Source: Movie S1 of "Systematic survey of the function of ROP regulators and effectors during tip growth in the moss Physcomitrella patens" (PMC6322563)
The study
The authors use transient RNAi to silence each family of regulators of ROP GTPases, plus the ROP effector RIC, in juvenile moss plants regenerating from protoplasts, and examine growth and cell shape. One family, the ROPGDIs, removes inactive ROP from the plasma membrane.

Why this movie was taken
To look at actin near the cell cortex when the ROPGDIs are silenced. Cells are from 7-day-old living plants stably expressing Lifeact-mEGFP, a live-cell actin probe (shown in grey; brighter means more labelled actin). Left panel: control RNAi. Right panel: GDI RNAi, using a construct against the 5'-UTRs of the GDI genes. Imaging is variable angle epifluorescence microscopy (VAEM). There are 61 frames; the printed clock runs from 00:00 to 01:00 (read as min:s), about 1 s per frame. Scale bar 2 µm.

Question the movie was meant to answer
How does the cortical actin array behave over time in control and GDI-RNAi cells, and does it differ between them?

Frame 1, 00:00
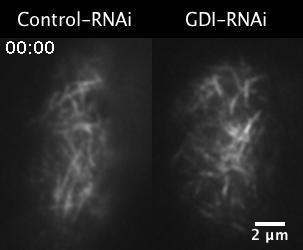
Just beneath the plasma membrane, each moss cell keeps a thin meshwork of actin filaments and bundles, labelled here by Lifeact-mEGFP. In moss tip growth, actin is essential, working with formins, which build filaments, and myosin XI, which helps organise secretion. ROP GTPases help decide where growth happens: GEFs switch ROP on at the membrane, GAPs switch it off, and GDIs extract inactive ROP so that it can be recycled. Without GDIs, ROP would be expected to linger or spread on the membrane, possibly disturbing polarity and the actin beneath it. The movie asks whether that changes how the cortical array remodels over a minute.

At the start, both cells have a well-populated cortical array, so losing GDI function has not abolished cortical actin. The control cell holds crossing filaments and bundles, several running roughly along the long axis of the visible patch at one end. The GDI-RNAi cell holds many short segments at mixed angles, plus a dense cluster with one bright, straight bundle, probably several filaments side by side. The array fades at its edges probably because the curved cortex leaves the shallow illuminated layer. One still of one cell per condition cannot establish a difference in organisation, and says nothing yet about turnover.

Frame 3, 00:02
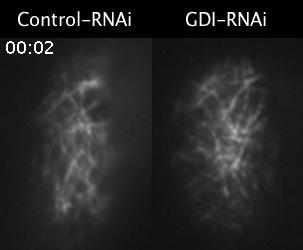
Actin is being rebuilt within seconds in both cells, so the cortical array stays populated while its individual filaments and bundles come and go. In the GDI-RNAi cell, the bright straight bundle is still present at one second but has largely broken up or faded by two, leaving finer filaments. Nearby, where there were only short segments, a straight bundle about 3 µm long now runs toward the central cluster, and thin filaments fan out from the cluster's far side.

The control cell keeps its oblique and transverse bundles. Most of its parallel bundles at the opposite end give way to a looser mesh, though one diagonal strand among them holds its place. In Arabidopsis cortex, filaments grow at 1.6-1.8 µm/s but live about 15-20 s and are severed only about 0.01 times per µm each second (PMC13280191). At those rates growth could build a bundle this fast but severing alone would rarely break one, so unbundling, myosin-driven sliding or movement out of the illuminated layer probably contributes. Silencing GDI clearly has not frozen the array. From one second to the next its fine actin pattern correlates at about 0.62, against 0.84 in the control, a first sign of faster remodelling.

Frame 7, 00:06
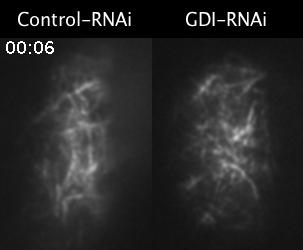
The control cell is preserving a framework while remodelling the mesh around it, whereas the centre of the GDI-RNAi array is reorganised almost every second. In the control, the oblique bundle at one end stays recognisable throughout and the transverse bundle persists more loosely. Between them and the other end, longitudinal strands sharpen into a ladder-like pattern, and a bent bundle present by five seconds remains at six.

In the GDI-RNAi cell, the 3 µm bundle kinks and fragments within about a second. Filaments then converge on a bright focus that loosens again, and at six seconds a curved bundle of similar length lies where branching strands had been. Growth at about 2 µm/s would struggle to build that in one second, so existing filaments probably slid together, swung into place or entered the illuminated layer. The bend may reflect myosin-driven force.

One short bundle near the GDI-RNAi array's edge does persist, so not everything there turns over quickly. Faster remodelling without GDI is a hint from one cell, not yet a conclusion.

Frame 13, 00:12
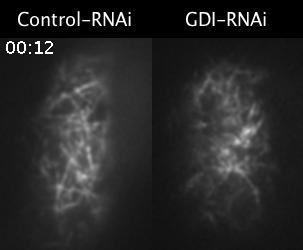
Both cells combine lasting actin structures with mesh that is rebuilt every second or so, but the GDI-RNAi cell still replaces more of its array. Over these six seconds its fine pattern keeps a correlation of only about 0.28 with where it began, against 0.63 in the control. In the GDI-RNAi cell, a bright bundle cluster nevertheless holds its place for all six seconds while its straight arm frays into two prongs. The curved bundle also stays recognisable, though it dims at times, and a fainter arc joins it on the opposite side. Between these sites, filaments gather into a star-like focus, briefly link to the cluster, then disperse into mesh. Local crosslinking or renewed nucleation could keep such sites populated as filaments turn over. The arcs may be bending around an underlying organelle, perhaps a chloroplast, but none is labelled; moss actin is known to cage chloroplasts (PMC2684639).

The control cell keeps its oblique bundle and a diagonal strand at the opposite end, while its ladder dissolves into crossing filaments and its transverse bundle, bright at ten seconds, loosens by twelve. A few durable bundles without GDI therefore sit in a mesh that changes faster.

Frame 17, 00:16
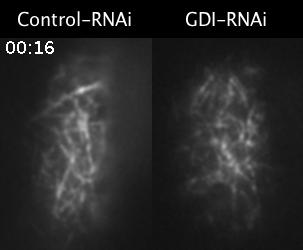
The control cell strengthens one long actin bundle while the GDI-RNAi cell takes its brightest cluster apart. In the control, the oblique bundle and a collinear strand merge into one nearly continuous cable by sixteen seconds, and a longitudinal bundle beside it also thickens. Bundling of neighbouring filaments probably explains this, though the cable may also have moved closer to the membrane. Remodelling continues at the opposite end, where a transverse strand, sharp at fourteen seconds, gives way to mesh within a second or two.

In the GDI-RNAi cell, the cluster narrows to a short bar, joins a curved strand at a Y-shaped junction, then breaks into spots and fragments. Nearby filaments now form an oblique bundle. At fifteen seconds they border an actin-poor area with a smooth arch, consistent with an underlying organelle, but the arch is largely lost a second later.

The cluster's stability at twelve seconds was therefore temporary, which adds to the contrast: the control's main bundle has lasted longer, and the array around it changes less each second. Severing could explain the fragments, but this is still one cell per condition.

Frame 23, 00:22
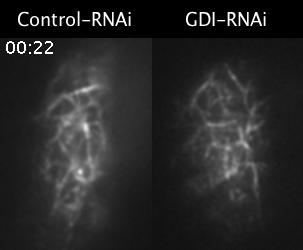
The GDI-RNAi cell keeps several actin bundles for seconds at a time within a mesh that changes much faster than the control's. Between sixteen and twenty-two seconds its fine pattern keeps a correlation of only about 0.30, against 0.74 in the control. The central oblique bundle breaks up within about a second, yet a long strand along one flank persists throughout. A transverse bundle is clear by nineteen seconds, becomes wavy at twenty-one and straightens by twenty-two. Crosslinking could stabilise such bundles, and the straightening may reflect tension from myosin. By the end, dense mesh has opened into a coarser, ladder-like network, probably as filaments bundled or thin ones were lost. Filaments also cross the area enclosed by the arcs, so an organelle pressed against the membrane need not explain those curves.

The control cell retains its oblique cable, the neighbouring longitudinal bundle and the diagonal strand at the opposite end, while surrounding mesh reorganises into rounded openings. Both cells therefore mix durable bundles with turnover, but the control holds a lasting framework across its array, and no GDI-RNAi framework of that kind is visible.

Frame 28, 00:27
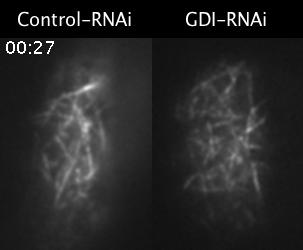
The GDI-RNAi cell rapidly rebuilds the centre of its array while keeping some actin along one flank. Within a second its ladder-like network gives way to dense, short, curved filaments, so that coarser state was brief. A longitudinal bundle then appears in the centre by twenty-five seconds, splays at twenty-six and is lost in crossing mesh by twenty-seven. Severing and unbundling could free such filaments to bend and regroup, though exchange with deeper actin is also possible. The lower flank bundle stays in place throughout, probably anchored or crosslinked, whereas the upper flank's oblique strand is replaced by a thinner longitudinal one.

The control cell keeps the bright part of its oblique cable while the other end frays into finer strands. Its longitudinal bundle also lasts, and a long diagonal strand joins it in a V as the rounded openings disappear. Durable bundles occur in both cells, but the control's span more of its array; two cells cannot tie that to GDI loss.

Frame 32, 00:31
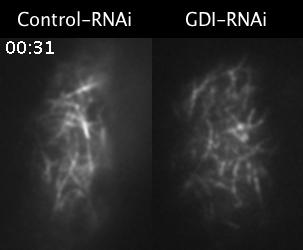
The GDI-RNAi cell gathers actin at one site as it disperses it from another nearby. Two neighbouring foci are bright at twenty-eight seconds. The lower briefly forms a small loop, then gives way to short, roughly parallel segments, while the upper tightens from a triangular mesh into a compact pair of spots with radiating strands. Crosslinking or myosin pulling could draw filaments together there, though local nucleation would also make a star. Across from the foci, a curved bundle lasts from twenty-eight to thirty seconds before fragmenting. The lower flank bundle also weakens by thirty-one, so any anchoring I proposed is not permanent.

The control cell strengthens a short bundle mid-array, with finer strands fanning into it, probably by zippering. Its oblique cable persists but shortens and dims, and the V gives way to crossing, arched filaments at the far end. Both cells concentrate actin locally, into a straight bundle in the control and a star-like cluster without GDI; similar GDI-RNAi stars dispersed earlier, so this is suggestive only.

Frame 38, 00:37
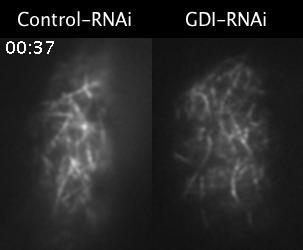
The two cells have now swapped the forms of actin gathering I contrasted at thirty-one seconds, so that difference was not characteristic of either condition. In the GDI-RNAi cell, the compact star loosens into a branched mesh by thirty-three to thirty-four seconds, then becomes an oblique bundle at the same site from thirty-five. Actin stays concentrated there while its arrangement changes, which fits local crosslinking and zippering of splayed filaments better than complete dispersal and reassembly. Nearby, a longitudinal bundle persists from thirty-two seconds on, and a hooked strand that appears at thirty-three on the upper flank is still there at thirty-seven. A long strand on the other side lasts about four seconds before breaking up.

The control's mid-array bundle frays from thirty-three seconds, leaving a bright spot in rounded mesh by thirty-seven. Filaments meanwhile converge at an apex farther along, at the top of the diagonal strand that has stayed in place since the start. The oblique cable also endures but gains crossing strands and dims. These two have outlasted every bundle followed in the GDI-RNAi cell, where single sites stay occupied but by strands that change form.

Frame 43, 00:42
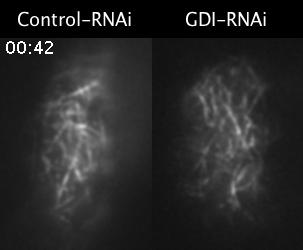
The GDI-RNAi cell now holds a central actin bundle together while changing its shape and branches, which supports the local crosslinking I proposed at thirty-seven seconds. The oblique bundle lengthens into a straight strand by thirty-eight, bends where it meets a transverse strand at thirty-nine, forks at its lower end through forty-one, then straightens by forty-two with a small hook at its tip. Zippering onto neighbouring filaments, with myosin pulling, could bend and straighten it, though individual filaments may have been replaced. The lower longitudinal bundle, now about ten seconds old, also persists as side strands join it, while the hooked strand on the upper flank splits into short parallel pieces.

The control cell's oblique cable loses its side branches but endures, and the distant apex extends into a crossed, then Y-shaped, bundle. Its mid-array spot spreads into mesh, then actin reconcentrates there. This is the control's least stable stretch so far: its fine pattern at forty-two seconds correlates at about 0.51 with that at thirty-seven. The GDI-RNAi cell manages 0.36, so bundles can last without GDI, but the array around them still turns over faster.

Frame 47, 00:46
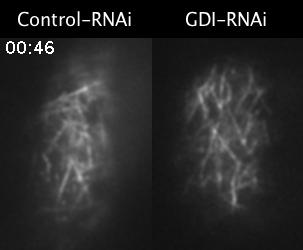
The GDI-RNAi cell briefly links separate actin bundles into a path across most of its array, then breaks it. At forty-three seconds the central oblique bundle splays while faint diagonal actin lies below it. By forty-four a strand from the upper flank runs into that diagonal, and by forty-five the path kinks and continues into the lower bundle, now about fourteen seconds old. Overlapping filaments probably zippered together, since the pieces were partly in place beforehand. A gap opens near the upper flank by forty-six, leaving a bright, branched apex on the surviving lower part. Severing or myosin tension could explain this, as could local movement out of the illuminated layer. The old central bundle thins to one arm of a V.

The control's oblique cable also lengthens again across its end of the array, its distant Y becomes an inverted V that holds from forty-four, and its mid-array focus disperses. The GDI-RNAi cell can thus assemble actin over most of its array, but only for a second or so. The durable strands that span an array are still the control's.

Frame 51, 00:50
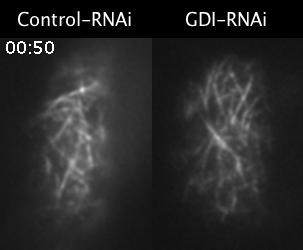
The GDI-RNAi cell consolidates the diagonal part of its actin path into one thick bundle and loses the long-lived bundle below it. By forty-seven seconds the diagonal rejoins the upper-flank actin, so the gap I noted at forty-six was brief. Overlapping filaments, or actin returning to the illuminated layer, probably closed it. The diagonal then gathers a bright node with radiating strands at forty-eight to forty-nine, and by fifty is straighter and brighter with fewer side branches, as expected if neighbouring filaments zipper into it. The lower bundle shortens from forty-eight and gives way to a faint loop after about seventeen seconds. Severing or unbundling could explain that loss. Upper-flank strands run nearly parallel, then cross.

The control's oblique cable persists, curving at one end. Its inverted V becomes a crossing by forty-eight to forty-nine, then a longer strand as one arm continues past the apex. Both cells thus rebuild bundles from existing sites, but the control's cable and the diagonal arm of its V have been present since the start, about three times as long as the GDI-RNAi bundle just lost.

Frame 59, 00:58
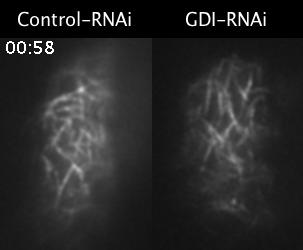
The GDI-RNAi cell takes its thick diagonal bundle apart, then rebuilds actin at the same site, so the consolidation I described at fifty seconds was temporary. The bundle still holds at fifty-one, but by fifty-three finer strands converge there. By fifty-five a curved bundle runs from the upper flank through the site again. A second, nearly parallel bundle is clear above it by fifty-seven, and a second later a cross-strand links the two into a zigzag. Residual filaments or crosslinkers probably mark the site for renewed zippering, though exchange with deeper actin could contribute. The mesh beneath thins, leaving a small bright patch at the far end.

The control cell keeps a bright spot on its oblique cable throughout, possibly a crosslinked junction, but the cable bends and parallel strands separate beneath it by fifty-eight. The distant strand returns to an inverted V, whose long diagonal arm never left. Both cells reuse sites while bundle shapes change. The GDI-RNAi cell still loses more of its pattern each second, although the gap is narrower than early in the movie; one cell each cannot assign it to GDI.

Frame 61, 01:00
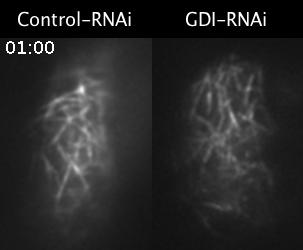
The GDI-RNAi cell loosens its zigzag of bundles into a star-like focus, while the control cell sharpens crossings within its mesh. Without GDI, the cross-strand still links the two bundles at fifty-nine seconds, but has largely faded by sixty. The lower bundle spreads into fine radiating strands, and the upper remains as a short, bright bar. Unbundling at a site that stays crosslinked would explain this, with severing possibly contributing. The patch at the far end becomes a thin transverse strand.

The control's inverted V becomes a crossing as one arm extends past the apex, and strands meet at a new node beneath the oblique cable. The cable persists and its bright junction intensifies, perhaps through added crosslinking.

Over the minute, both cells rebuild their mesh within seconds, but the GDI-RNAi array remodels faster. Its fine pattern correlates at about 0.62 after one second, 0.33 after five and 0.21 after ten, against 0.81, 0.70 and 0.63 in the control. The control's cable and diagonal arm last throughout, though their filaments may have been replaced. GDI silencing therefore goes with a less persistent array in this pair of cells; attributing it to GDI needs many cells.

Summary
Moss cells keep a thin actin meshwork beneath the plasma membrane and rebuild it continuously. Filament growth, severing, bundling and myosin pulling probably all contribute, though Lifeact alone cannot separate them or exclude movement out of the illuminated layer. ROPGDIs extract inactive ROP from the membrane, so silencing them might disturb this actin.

Both cells start with populated arrays (00:00), and fine mesh changes within one to two seconds. The control keeps a framework: an oblique cable, which strengthens by 00:16 and bends by 00:58, and a diagonal strand toward the other end, both present all minute, plus a longitudinal bundle between them that lasts most of it. The GDI-RNAi cell holds a bright cluster from 00:06 to 00:12, loses it by 00:16, then gathers actin into a star at 00:31 that becomes a bundle by 00:35. It also keeps a longitudinal bundle for about 17 seconds, links bundles into a long path at 00:45, and ends with a zigzag loosening into a star (00:58 to 01:00). Both arrays stay populated, but the GDI-RNAi array keeps much less of its architecture.

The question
In this pair of cells the arrays do differ: actin remodels faster when GDI is silenced. The fine pattern correlates with itself at 0.81 after one second and 0.63 after ten in the control, but at 0.62 and 0.21 in the GDI-RNAi cell. The difference holds in every part of the array and through the whole minute, though it narrows somewhat late, and whole-array drift or image noise does not explain it. Places that carry a strand in at least 70% of frames cover 6.5% of the control array and 1.0% of the GDI-RNAi array. This agrees with the authors' own caption, which says that GDI knock-down increases actin dynamics.

Silencing GDI neither abolishes cortical actin nor freezes it, and some GDI-RNAi bundles last many seconds (00:12, 00:42). With one cell per condition, the movie cannot show that GDI loss is the cause. Differences in cell region or focus could also matter, so many cells are needed. Nor does it show the mechanism: ROP lingering on the membrane might alter actin assembly, but neither ROP nor its effectors are labelled.

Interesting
Strands meet at nearly one spot in the control, toward the end opposite the cable, for almost the whole movie (00:00, 00:12, 00:31, 00:46, 01:00). The diagonal strand below it stays while other arms come and go, switching the pattern between a crossing and an inverted V. This could be a membrane anchor or nucleation site; I am fairly sure of the persistence, not the cause. Co-imaging formin, or photobleaching the strand to see whether filaments are replaced within it, would test it.

Curved actin borders a dim, rounded area in the GDI-RNAi cell at 00:12. Moss actin is known to cage chloroplasts (PMC2684639), so filaments may wrap one here, but later filaments cross the area, so confidence is low. Imaging chlorophyll autofluorescence alongside actin would test this.

A star becomes a bundle at one site without GDI (00:31 to 00:35), and a zigzag becomes a star at 01:00. Crosslinkers may let one actin pool switch form. The changes are visible, but filament retention is uncertain. Single-filament tracking, plus crosslinker or myosin XI perturbation, could distinguish rearrangement from replacement.

